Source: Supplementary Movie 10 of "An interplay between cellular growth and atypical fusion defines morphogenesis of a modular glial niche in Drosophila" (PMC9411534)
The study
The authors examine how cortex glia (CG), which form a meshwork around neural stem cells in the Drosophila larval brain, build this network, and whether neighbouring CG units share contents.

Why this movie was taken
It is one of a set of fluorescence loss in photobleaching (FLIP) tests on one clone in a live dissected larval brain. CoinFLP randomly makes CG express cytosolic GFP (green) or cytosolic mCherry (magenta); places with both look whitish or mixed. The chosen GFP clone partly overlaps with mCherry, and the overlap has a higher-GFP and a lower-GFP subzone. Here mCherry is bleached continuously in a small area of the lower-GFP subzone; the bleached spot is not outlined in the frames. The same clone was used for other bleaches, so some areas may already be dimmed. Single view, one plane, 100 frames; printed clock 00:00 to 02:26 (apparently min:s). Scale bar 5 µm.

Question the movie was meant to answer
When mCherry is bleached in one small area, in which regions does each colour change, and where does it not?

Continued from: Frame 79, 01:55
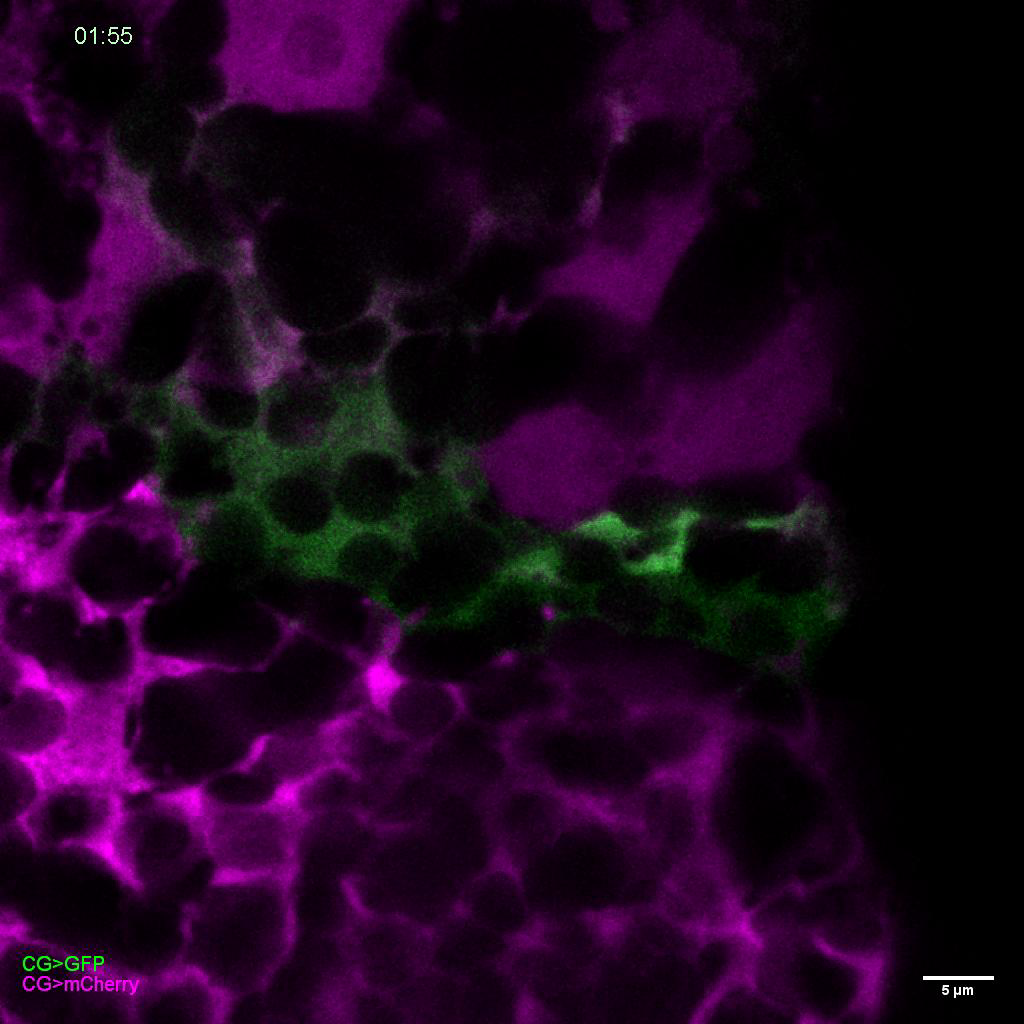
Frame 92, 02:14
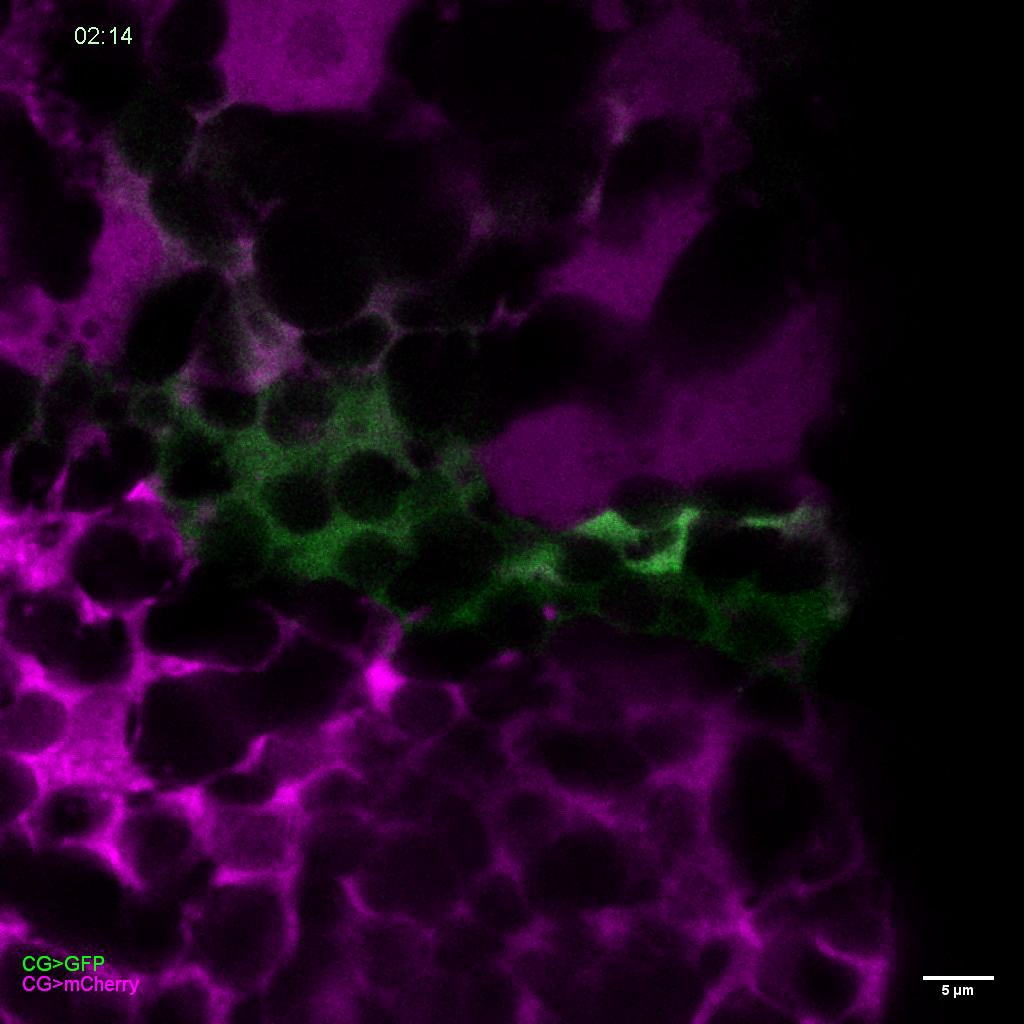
The overlap glia are approaching a steady state: from 01:55 to 02:14 the mesh around the small enwrapped cells loses about a further eighth of its small remaining mCherry and stays GFP-dominant, while the cytoplasm between the larger enwrapped cells dims by only a few per cent and keeps mCherry mixed with GFP. The remaining reserve is probably weakly coupled to the sink.

Continued bleaching would destroy any mCherry entering the mesh, so its low level does not exclude inflow from neighbours. The better evidence comes from the neighbours themselves. The abutting dimmer mCherry-only glia keep their signal with a sharp border, which favours separation. The very bright glia fade by a few per cent more, so on that side the case rests mainly on their lack of GFP.

The GFP-rich strip keeps a little mCherry along its length, most visibly at its outer tip at the tissue edge, and it does not fall here. The strip is therefore poorly connected to the sink, although a thin mCherry-only process lying against the tip could contribute there. GFP persists throughout, so the clone's cytoplasm remains in place.

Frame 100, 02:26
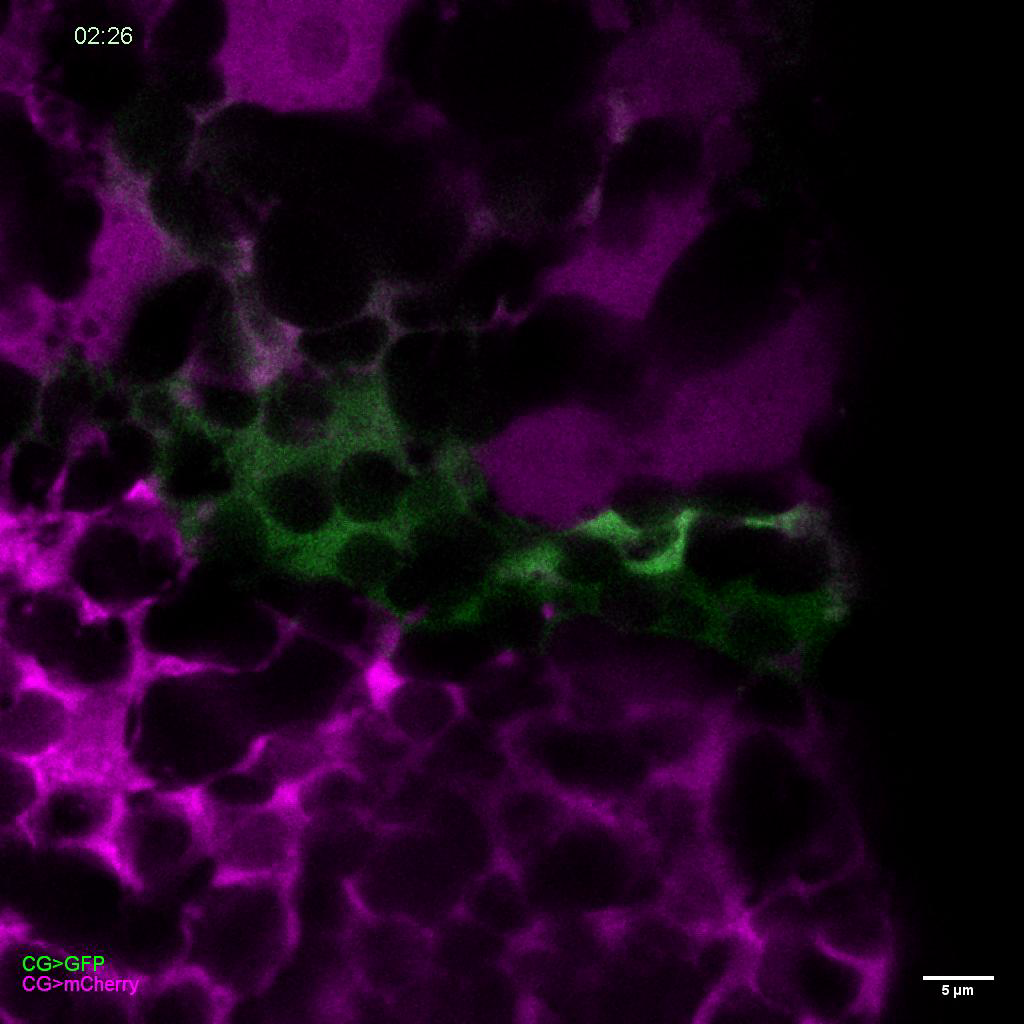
The overlap glia end the recording near a steady state: from 02:14 to 02:26 changes are only a few per cent. The mesh around the small enwrapped cells remains depleted of mCherry, while the cytoplasm between the larger enwrapped cells keeps its mixed signal, probably behind narrow passages or a partial barrier.

Over the whole movie, mCherry fell by about nine tenths at the depleted border, by about four fifths 8 to 10 µm into the lower-GFP mesh and by roughly half between the larger enwrapped cells, while GFP persisted. That sequence supports diffusion through shared cytoplasm better than interleaved, separate processes. The dimmer mCherry-only glia lost under a tenth, no more than glia far from the sink, which favours membrane separation. The very bright glia lost about a quarter overall and more near the mesh, probably through bleaching of their edge and internal mixing, but a slow leak is not excluded.

The GFP-rich strip kept its low mCherry throughout, so it exchanged little with the draining mesh over these two and a half minutes. Fusion remains a plausible origin for the shared pool, but a polyploid or multinucleate glial cell carrying both reporters would drain the same way.

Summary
Cortex glia wrap neural stem cells and their progeny in sheets of cytoplasm. Where that cytoplasm is continuous, cytosolic reporters should diffuse through it. At 00:00, glia in the lower-GFP overlap held both reporters. By 00:05, mCherry had dropped by more than half near the mesh's border with the very bright mCherry glia, probably mostly by direct bleaching. By 00:19, the loss had spread 10 to 15 µm into the mesh, as expected if distant mCherry drains through shared cytoplasm to a sink. The mesh then kept losing roughly 15 to 25% of its remaining mCherry every 19 s or so, with a time constant near 45 s, and levelled off only toward 02:26, about 80% down at 8 to 10 µm. Cytoplasm between the larger enwrapped cells lost about half, so its coupling to the sink is probably weak. GFP persisted, so the clone stayed in place. The dimmer mCherry-only glia abutting the mesh barely changed, which favours a separating membrane. The very bright glia lost about a quarter of their mCherry, more near the mesh, yet contain almost no GFP, so direct bleaching of their edge is likelier than an open connection. Fusion could have created the shared pool, but a polyploid or multinucleate cell carrying both reporters would drain similarly; cortex glia of both kinds are known (PMC13062304).

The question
Largely answered. mCherry falls through the lower-GFP mesh, first near its border with the very bright glia and then farther in (compare 00:00, 00:19 and 01:16), including the GFP-bearing cytoplasm among small inclusions about 20 µm away. It falls less between the larger enwrapped cells (01:55, 02:26). The GFP-rich strip keeps its low mCherry while the neighbouring mesh empties, so the two subzones exchange little on this timescale. In a companion recording of the same clone (Supplementary Movie 9), bleaching mCherry in the strip likewise left about 95% of it in the mesh. The dimmer mCherry-only glia lose under a tenth, like glia far from the sink. The very bright glia fade slowly and specifically in this recording; the same glia were stable in Supplementary Movie 9. GFP persists in the mesh and the strip, and small local changes probably reflect focal shifts. Without a marked bleaching spot, direct bleaching and exchange cannot be cleanly separated near the border.

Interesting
1. The overlap has a retained reserve: mCherry between the larger enwrapped cells changes fairly abruptly to the depleted mesh (01:16 to 02:26), although the reserve itself drains slowly. A narrow neck or partial membrane could restrict exchange. I am fairly confident of the step, less so of its cause. Bleaching inside the reserve, followed by electron microscopy, would test this.

2. The very bright glia lose mCherry late and with a gradient toward the mesh (compare 00:19, 00:57 and 02:26). Thin processes beside the sink dim in the first seconds, which suggests stray bleaching followed by mixing within that pool. A slow leak into the mesh is possible but should have brought GFP across. I am confident of the loss, moderately of the cause. Bleaching farther from that border would decide.

3. Some rounded bodies in the mesh contain faint reporter, and at least one beside the depleted border shifts from mixed to GFP-dominant by 00:19. They could be glial nuclei, which small fluorescent proteins can enter, suggesting several nuclei sharing one pool. Out-of-focus glia over unlabelled cells is equally plausible, so confidence is low. A nuclear Repo marker and z-stacks would decide.

4. Glia at the mesh's far flank contain clusters of small, reporter-free round inclusions (00:00, 00:19). They could be lipid droplets, known in larval cortex glia (PMC4601084), or vacuoles or thin neurites in cross-section. Confidence is low; a neutral-lipid dye plus a membrane marker would distinguish these.

